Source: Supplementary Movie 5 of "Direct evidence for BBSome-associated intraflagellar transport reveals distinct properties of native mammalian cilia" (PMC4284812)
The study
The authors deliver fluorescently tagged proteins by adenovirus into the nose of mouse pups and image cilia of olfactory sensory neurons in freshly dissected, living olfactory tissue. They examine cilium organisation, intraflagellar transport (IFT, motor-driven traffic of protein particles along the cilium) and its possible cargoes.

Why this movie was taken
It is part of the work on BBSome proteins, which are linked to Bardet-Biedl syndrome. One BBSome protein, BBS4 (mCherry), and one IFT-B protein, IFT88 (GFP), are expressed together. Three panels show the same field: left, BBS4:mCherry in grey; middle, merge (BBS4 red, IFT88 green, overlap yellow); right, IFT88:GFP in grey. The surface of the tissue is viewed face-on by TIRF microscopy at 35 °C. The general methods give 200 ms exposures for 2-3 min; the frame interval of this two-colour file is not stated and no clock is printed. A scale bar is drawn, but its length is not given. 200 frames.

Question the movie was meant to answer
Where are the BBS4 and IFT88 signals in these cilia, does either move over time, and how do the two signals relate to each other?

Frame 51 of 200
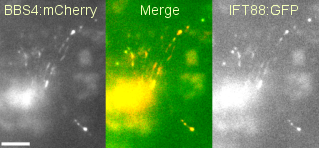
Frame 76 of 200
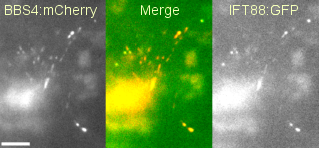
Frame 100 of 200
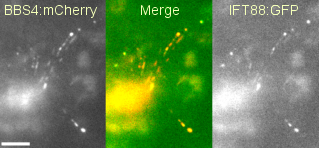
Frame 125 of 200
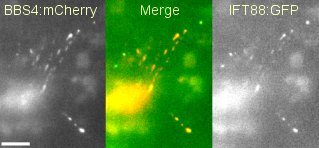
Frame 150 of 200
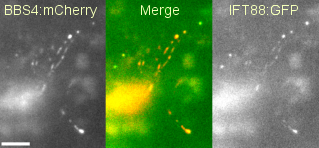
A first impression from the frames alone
A train stalls short of the tip, receives particles, then restarts away from the tip and leaves a fragment. Seen: double-labelled beads gather into one bead short of the end spot and wait there for many frames; faint BBS4 particles reach it near frames 102 and 112; it then elongates and moves steadily away from about frame 110, leaving a smaller double-labelled bead (frames 114-126). Inference: turnaround or train reassembly may happen at a waiting site before the tip, and arrival of new material may trigger departure by delivering dynein-2 or completing the train. A single event cannot separate trigger from coincidence.

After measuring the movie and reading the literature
Train waits near cilium tip, restarts, splits
In one mouse smell-neuron cilium a cluster of transport particles sits still just short of the tip, takes in other particles, then splits and mostly heads back; this one event cannot show that new arrivals cause the restart, and stops, restarts, merges and splits are already counted in the paper's supplement.

The limits come first. This is one event in one cilium. The test that the trigger idea needs, arrivals against departures in many cilia, was not done, and dynein-2 and the end of the axoneme are unlabelled.

What is seen is clear. BBS4 and IFT88 travel together in small trains. Short of the bright tip spot a double-labelled bead stays put: after drift correction with two off-cilium spots it holds 8.7-8.9 px from the tip's starting position over frames 17-92. A second bead waits at about 13 px and joins it at 66-70. At 84-91 a piece comes back from the tip and merges at 92-94. A base-side particle makes contact at 101-102. By 109-110 the bead has split in both channels: one part goes to the tip, and the bulk leaves toward the base at 0.36 px per frame. A small bead stays behind. The first reader's description holds, with the piece from the tip added.

The cause is untested, and the timing is mixed. Against a trigger: of four base-side arrivals at the waiting bead (about 30, 71, 78, 102; one weak), only the last was followed by departure. A random frame follows an arrival within 7-10 frames with probability 0.41-0.54. The second particle the reader cites, near 112-113, meets a train already leaving. For a trigger: the steady run starts about seven frames after the contact at 102. The bead does shift before that contact, but by only about 0.6 px once the tip's own shift is removed, so I do not lean on it. Reassembly short of the tip is supported as a description; trigger by arrival is not.

A fixed waiting site is also weak. The residual bead is 1.8 px from the old position in the tissue frame and 0.5-1 px off relative to the tip edge, and another bead waited at 13 px. It may be the second arriving particle, passed through and stalled (inference). The tip slips inward about 1.3 px around the restart, so release from an adhesion is possible.

The full sequence was seen in 0 of 14 cilia in three other movies; long-lived sub-tip beads in about 2 of 14, by eye.

The source paper already reports and counts stalls, restarts, reversals, fusions, fissions and collisions, and infers remodelling away from base and tip (text; Supplementary Figure 3). Figure 5n, the kymogram for this experiment, does not single out such an event. In Chlamydomonas, splitting and mixing at the tip with stochastic departure is known, and crossing trains can stall each other in a tubulin mutant. What is left is a well-resolved two-colour example of known behaviours, with a weak lead about material returning from the tip.

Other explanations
1. Arrival from the base triggers departure (about 12%). For: contact ~102, fission 109, run from ~109. Against: 3 of 4 arrivals had no such effect; chance coincidence 0.41-0.54; small shift before contact. The piece from the tip (92-94) is another candidate trigger, also n=1. 
2. The bead marks the end of a shorter microtubule or second cilium (about 18%, may combine with the best explanation). For: position steady to 0.1-0.3 px over 75 frames; residual bead nearby. Against: the residual is 1.8 px away in the tissue frame and ~0.5-1 px away relative to the tip edge, more than the scatter; another bead dwelt at ~13 px; trains cross the site; one track in projection. No marker, so not excluded. 
3. Membrane adhesion holds the train and its release lets the cilium slip (about 10%). For: tip edge shifts ~1.3 px around the restart; pausing with surface adhesion in Chlamydomonas (PMC3679542). Against: slow drift starts before release and the tip shifts again after frame 180. 
4. Drift, focus or display artefact (under 3%). Against: both channels, after independent drift correction.

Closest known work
Nearest: PMC4284812 (source, opened): same cells and proteins, and every element counted one by one. Left as new: one two-colour example combining them, with a piece from the tip merging before departure. 
PMC5662288 (opened): Chlamydomonas trains split and mix at the tip and depart stochastically; here it is short of the tip. 
PMC5331336 (opened): C. elegans IFT-dynein single molecules pause and switch direction anywhere, with no hotspot; single motors, not trains. 
PMC11770126 (opened): Chlamydomonas VashL-mutant trains stop when opposite trains cross; resembles the hold at 102-108. 
PMC3679542 (opened): paused trains coupled to surface adhesion and gliding in Chlamydomonas; direction evidence differs.

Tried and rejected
Tip-spot drift correction made the bead seem to creep to the tip and back at frames 70-103; two off-cilium spots removed it. The automatic IFT88 bead track jumped to the distal fragment at 109 and its later slopes were discarded. Line fits to single arrivals were noisy (rms up to ~1.8 px), so meeting times come from profiles and frames. Strip sums after fission overlap and cannot say where material went. My first draft said the ~44 arrival failed to release the bead and that movement clearly preceded the first arrival; both were too strong and are narrowed here.

